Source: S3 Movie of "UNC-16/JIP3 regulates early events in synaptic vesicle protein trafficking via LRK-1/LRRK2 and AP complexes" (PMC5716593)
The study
The authors ask how synaptic vesicle proteins are sorted into transport carriers in the neuronal cell body and sent along the neuronal process. They compare wild-type worms with mutants in several trafficking genes, looking at the composition and size of the carriers.

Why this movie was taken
It is the wild-type recording for the carrier-size measurements. A living L4 worm, anaesthetised in levamisole on an agarose pad, expresses GFP::RAB-3, a marker of synaptic vesicle protein carriers, in the PLM touch receptor neuron. The paper says the PLM neuronal process is filmed. Single greyscale panel, GFP signal bright on black; spinning disc microscope, 100x. Acquisition is stated as 5 frames per second for 3 min, but the file has 350 frames, so it may be shortened or subsampled and its real duration is uncertain. No clock, labels or scale bar are visible in the frames supplied; the orientation of the neuron is not stated.

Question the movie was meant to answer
What size are the GFP::RAB-3 compartments in the process of a wild-type PLM neuron, and how do they move?

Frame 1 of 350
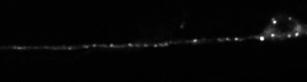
The PLM touch neuron makes synaptic vesicle proteins in its cell body and ships them down one long, thin process to distant synapses. In other work, these proteins leave the Golgi in membrane carriers, the kinesin-3 motor UNC-104/KIF1A hauls the carriers outward along plus-end-out microtubules, and dynein brings some back. RAB-3 is a lipid-anchored GTPase on these membranes, so a GFP::RAB-3 spot reports a carrier or a cluster of them, while dimmer, even signal probably includes unbound protein. The recording asks how large these compartments are in a wild-type neuron and how they travel.

At the start, the cell body holds several bright compartments around a dark, rounded area that is probably the nucleus; these may be Golgi-associated or endosomal, which RAB-3 alone cannot settle. The brightest compartment sits where the process leaves the cell body, either departing, returning or parked. Beyond it, the process carries many small, unevenly spaced spots over a faint continuous signal, so the supply route is already loaded. Their brightness varies, suggesting different RAB-3 content, but spots near the resolution limit look similar in width whatever their true size. One frame cannot show which carriers are moving.

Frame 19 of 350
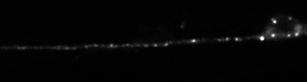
Most carriers stay in place over this interval, while one large carrier partway along the process shuffles back and forth. This bright GFP::RAB-3 compartment first edges toward the cell body, pauses, then reverses and ends slightly farther out than it began. Its net shift is less than its own width. A faint spot outside the process and the compartments in the cell body hold still, so the worm itself has not drifted. Reversal on one track suggests that outward (UNC-104) and inward (dynein) motors are both attached and neither wins for long, though a loosely tethered carrier could also jiggle this way. The spot is drawn out at first and later rounder and brighter, perhaps as two overlapping carriers come together or as it moves into focus.

The compartment at the exit from the cell body has not moved, which favours parked over departing. In the most distant stretch, a small carrier slides off the outer side of a bright stationary one and runs outward for a few spot widths until it fades from view, while its neighbour stays. UNC-104 probably drives it, so export is already under way. Nearer, a brighter spot divides, leaving one part in place as a faint part drifts outward.

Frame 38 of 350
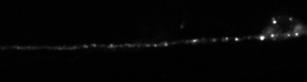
Two small GFP::RAB-3 carriers break out of pauses at about the same moment and head outward in separate parts of the process. The nearer one starts as a dim spot just beyond two brighter carriers near the cell body, barely shifts at first, then creeps away and takes its longest step at the end. The farther one leaves a bright cluster and pulls clear within a few frames. Neighbours on either side of both carriers stay put, so this is transport along the process, not movement of the worm. UNC-104 probably gained the upper hand on each, or each slipped a tether; they are too far apart for one obstacle to have held both. In other work on C. elegans motor neurons, most pauses of RAB-3 carriers fall at microtubule ends (PMC7873188); crowding or actin could also have held them here.

The large carrier between them repeats its shuffle, moving toward the cell body and then most of the way back. It is more elongated now, so the earlier rounding did not last; two overlapping carriers or a stretched compartment would both fit. The bright compartment at the process exit remains parked.

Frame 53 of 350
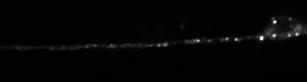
Transport now runs both ways in the same stretch of process. The large carrier that had been shuffling holds at first, then makes a steadier run toward the cell body, probably with dynein winning for longer. As it goes, a dimmer GFP::RAB-3 spot is left behind and the two become resolvable. This favours overlapping carriers over one stretched compartment, although a single compartment pulling apart would look the same, and measured as one spot the pair would have seemed oversized.

The small carrier that broke out of its pause keeps heading outward, creeping and then stepping faster, so the two converge without meeting. Farther out, one carrier moves inward and stops beside a stationary neighbour, while a faint one advances outward in bursts. Opposite movements along one process rule out worm drift and fit UNC-104 and dynein working on shared tracks. The exit compartment stays parked, while its neighbour in the cell body creeps away from it.

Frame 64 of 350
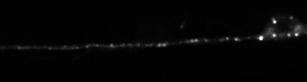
Directed transport stalls in the stretch where the two carriers were converging. The large carrier's run toward the cell body ends: it holds at first, splits briefly into two spots, then slips back outward and finishes as a short row of dimmer spots. Its signal is now shared among neighbours, which supports a cluster of carriers over one large compartment, although a shift in focus could account for some of the dimming. The small outward-bound carrier creeps toward it, fades and then stops short, probably because its motors detached or the stretch is crowded; the frames cannot separate these.

Farther out, the carrier that had stopped beside its neighbour stays there, the gap slightly narrower but still resolved, so the two pause side by side without visibly fusing.

The exit compartment holds until the last frame, then shifts outward by less than its own width while other cell-body compartments stay nearly still. That is too little to call departure. Its neighbour only wobbles, so its earlier creep was not sustained.

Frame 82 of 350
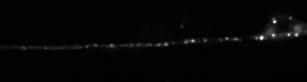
The clustered carriers now sort themselves into separate units. In the stalled stretch, the row of GFP::RAB-3 spots first closes up into one elongated signal, then resolves again: a dimmer carrier pulls away outward while a brighter, rounder one creeps the same way behind it. Close approach followed by separation favours overlapping carriers over fusion, and probably reflects UNC-104 engaging more effectively on one than the other. The pair farther out also parts, as the inner member slips slightly back toward the cell body and stops.

Nearer the cell body, another bright spot creeps outward, then spreads into a dim row, perhaps several carriers loosening or a stretching compartment.

The parked exit compartment puts out a small satellite on its outward side. It bulges out and stands briefly apart early on, then slips back until the two touch. Meanwhile a faint carrier that had waited a short way along the process drifts inward and reaches the same place, so the satellite that remains may hold both emerging and returning membrane. Budding or a carrier sliding out from behind the bright compartment would look alike. Far along the process, one carrier creeps inward while another moves outward late, so two-way traffic continues.

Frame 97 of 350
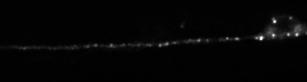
The two carriers that had just separated now travel in opposite directions. The dimmer GFP::RAB-3 carrier keeps going outward, while the brighter one reverses, runs toward the cell body early on, then almost stops. Its outward creep was therefore brief, and dynein probably took over while UNC-104 kept its neighbour moving. A string of dim signal appears between them and the bright spot loses intensity. Small carriers shed from a cluster would explain this, as would a stretched membrane tubule or carriers passing through; the string's separate faint peaks lean toward a cluster.

Nearer the cell body, the dim row gathers early into one compact spot and stays there, so that loosening was reversible and apparent carrier size depends on when it is measured. In the pair farther out, the outer member slips slightly toward the cell body late, narrowing the gap without merging.

The exit compartment remains parked with its satellite still beside it, so neither budding nor fusion has been completed. In the most distant stretch, discrete spots fade in place, which defocus could explain.

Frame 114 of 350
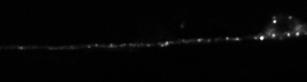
A traffic jam forms at the carrier pair partway along the process. The pair's outer member finishes its slip toward the cell body early and stops, while the dim outward-bound GFP::RAB-3 carrier from the last interval runs into the inner member. The inner spot first stretches, then becomes rounder and brighter, so the two signals now overlap. They may have fused or be queued on neighbouring tracks; earlier overlaps that came apart favour queuing. A size measured here would be too large. The site holds carriers from both directions, probably through crowding or a microtubule end.

Nearer the cell body, the two bright spots stay parked but exchange a small carrier. A dim spot emerges from the cell-body side of the outer one, crosses the gap and merges with the inner one late. It probably came from a dim neighbour farther out that had just closed on the outer spot, so a moving carrier may pass a stationary one; shedding from the outer spot is also possible. Dynein probably moves it.

The bright carrier that had reversed is now stationary. In the most distant stretch, one carrier sharpens, creeps outward and stops. The exit compartment stays parked; its satellite flickers and dims without leaving, so budding remains undecided.

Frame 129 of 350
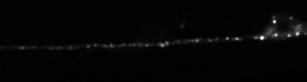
The jam at the carrier pair eases without clearing. The inner member's signal separates early from the outer one's and then dims steadily, while the outer member brightens within the first few frames and holds its place. A carrier queued on the inner spot may have moved outward onto its neighbour, or passed it. No transfer is resolved, and a change in focus could contribute. Losing the extra signal favours queuing over stable fusion.

Nearer the cell body, the bright carrier that had reversed slips slightly outward again and dims, so its run toward the cell body was not a lasting commitment to dynein. The two nearest the cell body stay parked.

Inside the cell body, the exit compartment's neighbour becomes lobed, then elongated, and shifts deeper into the cell body before stopping, leaving a dim GFP::RAB-3 signal behind. Other compartments barely move, so this is local: probably a brief motor pull, with either shed membrane or an uncovered neighbour behind it. The exit compartment and its satellite remain in place.

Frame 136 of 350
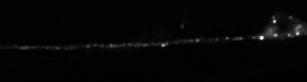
The jam sheds a carrier outward. A small GFP::RAB-3 spot appears on the outer side of the jammed pair, hangs there for a few frames, then pulls away along the process, while another small carrier already ahead of it keeps moving outward. The pair's outer member stays bright and still as the inner one continues to dim. Small carriers can therefore work past a stationary neighbour and continue, probably with UNC-104, which again favours queuing over fusion; the frames do not show which member released it.

The satellite beside the exit compartment also moves away along the process. It creeps outward early, then almost stops, leaving a darker gap while the bright compartment stays parked. Separation without obvious loss from the large compartment fits a carrier that had only paused there, though budding of a small piece remains possible.

Of the two carriers nearest the cell body, the outer stays compact until late, then the inner one spreads into a dim, elongated row as it did before. Repeated spreading suggests a loose cluster whose members shift apart, or a membrane that stretches; either makes measured size depend on timing.

The exit compartment's neighbour briefly stretches toward the exit, then rounds up, so its earlier shift deeper into the cell body did not continue.

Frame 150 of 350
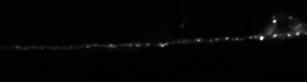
The loose cluster nearest the cell body breaks up, and one of its members travels inward. The dim row first resolves into separate GFP::RAB-3 spots. One stays put while another runs toward the cell body, slows midway, then takes its longest step late and pauses just short of the satellite. Its departure leaves the cluster dimmer, so separate carriers explain the repeated spreading better than a stretching membrane, though a tubule that pinched apart remains possible. Dynein probably moves the departing carrier. Its compact outer neighbour stays still, so the worm has not drifted.

Beyond the jam, traffic flows the other way. The two small carriers that were moving outward both continue; the leading one advances steadily through a row of stationary spots, and the one shed by the jam travels a shorter distance, then sharpens and stops. Inward and outward transport therefore proceed at the same time in different parts of one process.

The satellite slips back toward the parked exit compartment midway, so its outward move was brief and did not commit it to export. Inside the cell body, the discrete compartments hold position while diffuse signal beside the nucleus narrows and dims; reorganising Golgi-area membrane or defocus could explain this.

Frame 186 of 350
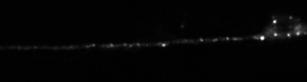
An outward-bound carrier completes one of the longest runs so far, while an inward-bound one is held up at the cell body. Beyond the jam, the leading small GFP::RAB-3 carrier keeps going and stops midway through the interval, some eight spot widths from where it set off. The one behind it waits in place, then takes a single step outward and stops too. UNC-104 probably drives both, so steady transport and stop-and-go transport occur side by side.

At the mouth of the process, the inward-travelling carrier reaches the satellite early and the two become one unresolved, brighter spot. It sits beside the parked exit compartment, then late on dims and spreads into a smear reaching toward that compartment. Loosening of a cluster, fusion, partial entry into the cell body or defocus remain possible, and the exit compartment shows no clear gain in size.

The carrier that had reversed creeps toward the cell body again, then stops. Closer in, the remaining cluster member spreads into a short row late while its compact neighbour holds still, so it too probably contains several carriers.

At the jammed pair, the inner signal closes up and disappears, leaving one round spot. Diffuse cell-body signal keeps fading; bleaching probably contributes, since the whole neuron dims.

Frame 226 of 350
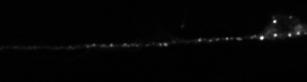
The jam resolves again into two carriers. Its single bright GFP::RAB-3 spot first smears outward, then elongates and splits into two spots; the inner member creeps slightly toward the cell body and stops, while the outer one settles a short way off. Since this place has held two spots before, overlapping carriers explain the single spot better than one large compartment, though a faint carrier arriving from farther out may have joined. The carrier that had run toward the cell body does not come apart: it stays one compact spot and slips slightly outward late.

The loose row nearest the cell body also resolves. One spot moves outward early and stalls short of the compact neighbour; late on, signal bridges the gap, the stalled spot dims and the inner remainder brightens, so at least part of it probably returned. Spots within such groups can inflate apparent size.

The satellite becomes compact again, edges outward, then spreads, without visibly entering the cell body, which weakens the partial-entry reading. The exit compartment stays parked. One cell-body compartment creeps slowly deeper while its neighbours hold. Diffuse signal there fluctuates rather than fading steadily, so defocus probably contributed to the earlier dimming.

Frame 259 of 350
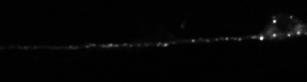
A paused carrier starts moving again, runs a short distance outward and stops. This bright GFP::RAB-3 spot, the same one that had earlier run toward the cell body, stays put for about half the interval, then moves about three spot widths within a few frames and holds. It remains compact and leaves only faint signal behind, so most of the membrane travelled together. The neighbours toward the cell body and the spot outside the process hold still, which rules out worm drift. UNC-104 probably engaged or a tether released, and this reversal in a bright, well-separated carrier is stronger evidence than earlier ones that one carrier can travel both ways.

Beyond the jam, one and probably two small carriers run outward early in close succession, passing stationary spots and stopping just short of the brightest carrier in that stretch. Parked carriers therefore do not block the process.

At the jam, the two members stay distinguishable; the inner holds while the outer dims and spreads. The satellite alternates between compact and smeared beside the parked exit compartment, without clear export or entry. Elsewhere, clusters loosen and regroup with little net transport.

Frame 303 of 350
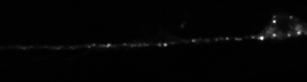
A piece of the satellite returns to the exit compartment, while the rest of the process settles into short-range reshuffling. The satellite gathers into one GFP::RAB-3 spot early, then divides: the outer part stays where it was while the inner part creeps toward the cell body and late on touches the parked exit compartment, drawing it out on that side. Dynein probably pulled it in. The frames cannot tell docking from fusion, but the mouth of the process is a place where membrane comes back as well as leaves.

The carrier that ran outward last time only slips slightly farther out and back as it dims, so whatever engaged UNC-104 did not keep it moving. At the jam, the outer member creeps toward the inner one late, narrowing the gap without merging, while the inner stays compact.

Farther out, two other groups shift. One carrier creeps toward the cell body and nearly reaches a stationary neighbour. On that neighbour's cell-body side, the brightest carrier of the stretch, still until now, creeps outward by about one spot width and rounds up late, again showing that size depends on timing.

The cluster nearest the cell body remains loose. Cell-body compartments hold position while diffuse signal tightens and spreads again.

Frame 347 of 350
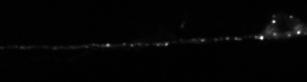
The carrier that had run outward now reverses, returning toward the cell body in two distinct steps separated by a hold, then slowing to a creep. Its path is stepwise, probably because dynein engages intermittently. The GFP::RAB-3 spot closes on a dim inner neighbour, which is no longer distinct at the end; overlap, fusion or departure could explain that. Stationary spots on either side rule out worm drift, so the earlier outward run was not a commitment to export.

At the jam, a dim carrier arrives from farther out. It runs inward late and merges with the outer member, which lengthens and shifts slightly outward as it comes in, while the inner member creeps inward a little. The site thus takes in returning carriers as well as outward-bound ones, and the pair's earlier approach was not fusion. Farther out, part of a dim row gathers into a compact spot, again changing apparent size without clear long-range transport.

The satellite edges late toward the parked exit compartment but stays distinguishable. The nearest cell-body compartment dims in place; focus or lost membrane could explain this, and no departure is visible.

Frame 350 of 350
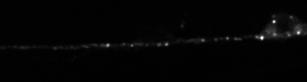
The neuron ends the recording with its carriers mostly paused, and no new directed run is visible over these last few frames. The bright GFP::RAB-3 spots along the process keep their places, the satellite stays distinguishable beside the parked exit compartment, and the cell-body compartments hold. Faint signal in the outer process and beside the nucleus only changes shape from frame to frame, which small carriers or focus could explain. So short a stretch cannot separate a stable tether from a brief pause between motor pulls.

Across the movie, this wild-type process mixed long pauses with runs in both directions, probably as UNC-104 and dynein engaged intermittently. Bright carriers made short, reversible runs, while some small, dim ones travelled up to about eight spot widths past stationary neighbours. Several large spots later resolved into smaller ones, so apparent size partly reflects clustering. Most isolated spots are as wide across the process as along it, as expected near the resolution limit. Without a scale bar the frames give no absolute carrier size, and a comparison with the mutants would need the same imaging conditions.

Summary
The PLM neuron builds synaptic vesicle proteins in its cell body and sends them along its process on membrane carriers. In other work, UNC-104/KIF1A drives outward transport and dynein inward; neither motor is labelled here. The process was already loaded at frame 1, with GFP::RAB-3 spots over fainter continuous signal. Most bright carriers stayed paused, with short runs between pauses, while small, dim carriers moved past them. Outward runs were visible from the first frames, two more carriers set off outward by frame 38, and by frame 53 traffic clearly ran both ways. A large spot then resolved into smaller ones (frames 64–82); the dimmer part ran outward into a pair of carriers partway along the process and jammed there by frame 114. Small carriers left outward from the region of the jam from about frame 126, the leading one travelling about eight spot widths before stopping near frame 174. Another carrier ran inward from frame 136 and reached the mouth of the process by about frame 152. One bright carrier ran outward at frames 243–250 and returned in steps from frame 306. The brightest compartment stayed parked at the cell-body exit throughout. The real duration is uncertain, so frame numbers give order rather than speed.

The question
Partly answered. For movement, the frames show long pauses, runs in both directions and reversals, most clearly at frames 38, 53, 97, 150, 186, 259 and 347. Stationary neighbours, a still spot outside the process and a nearly motionless cell body argue against worm drift. For size, the process contains mostly small, compact spots of varied brightness. Most isolated ones are about as wide across the process as along it, as expected for objects near the resolution limit, and there is no scale bar, so no absolute value can be given. Some large spots later resolved into smaller ones (frames 64, 82, 150, 226), so clustering can inflate apparent size. The paper's unc-16 recording shows long, bright stretches, but it is partly saturated and has different contrast, so widths cannot be compared directly. Whether wild-type carriers are unusually small needs mutant recordings made under identical conditions.

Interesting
1. The exit compartment stayed parked from frame 1 to 350, with a satellite beside it that bulged out at about frame 66 and was joined by inward-moving carriers (frames 74 and 152). Part of it touched the exit compartment again by frame 294. This may be a sorting endosome or a holding site where membrane both leaves and returns. Confidence is high that it parked, moderate that carriers gather there, low on its identity. Golgi and endosome markers, plus photobleaching to detect exchange, would test this.

2. Carriers repeatedly gathered and separated at one place partway along the process (frames 114, 129, 136, 226, 347), arriving from both directions. A microtubule end or actin-rich site could hold them there; in C. elegans motor neurons most pauses of RAB-3 carriers fall at microtubule ends (PMC7873188). Confidence is high that the site recurs, low on the cause. Co-imaging microtubule ends and actin, then severing or perturbing them, would test it.

3. One bright carrier, compact and well separated for much of the movie, ran inward, outward and inward again (frames 97, 259, 347), suggesting that opposing motors share a carrier or that it switches tracks. Confidence is fairly high for the last reversal and moderate for the first, when carriers overlapped. Photoactivating single carriers, with partial loss of UNC-104 or dynein, would test it; imaging without levamisole would check for an anaesthetic effect.

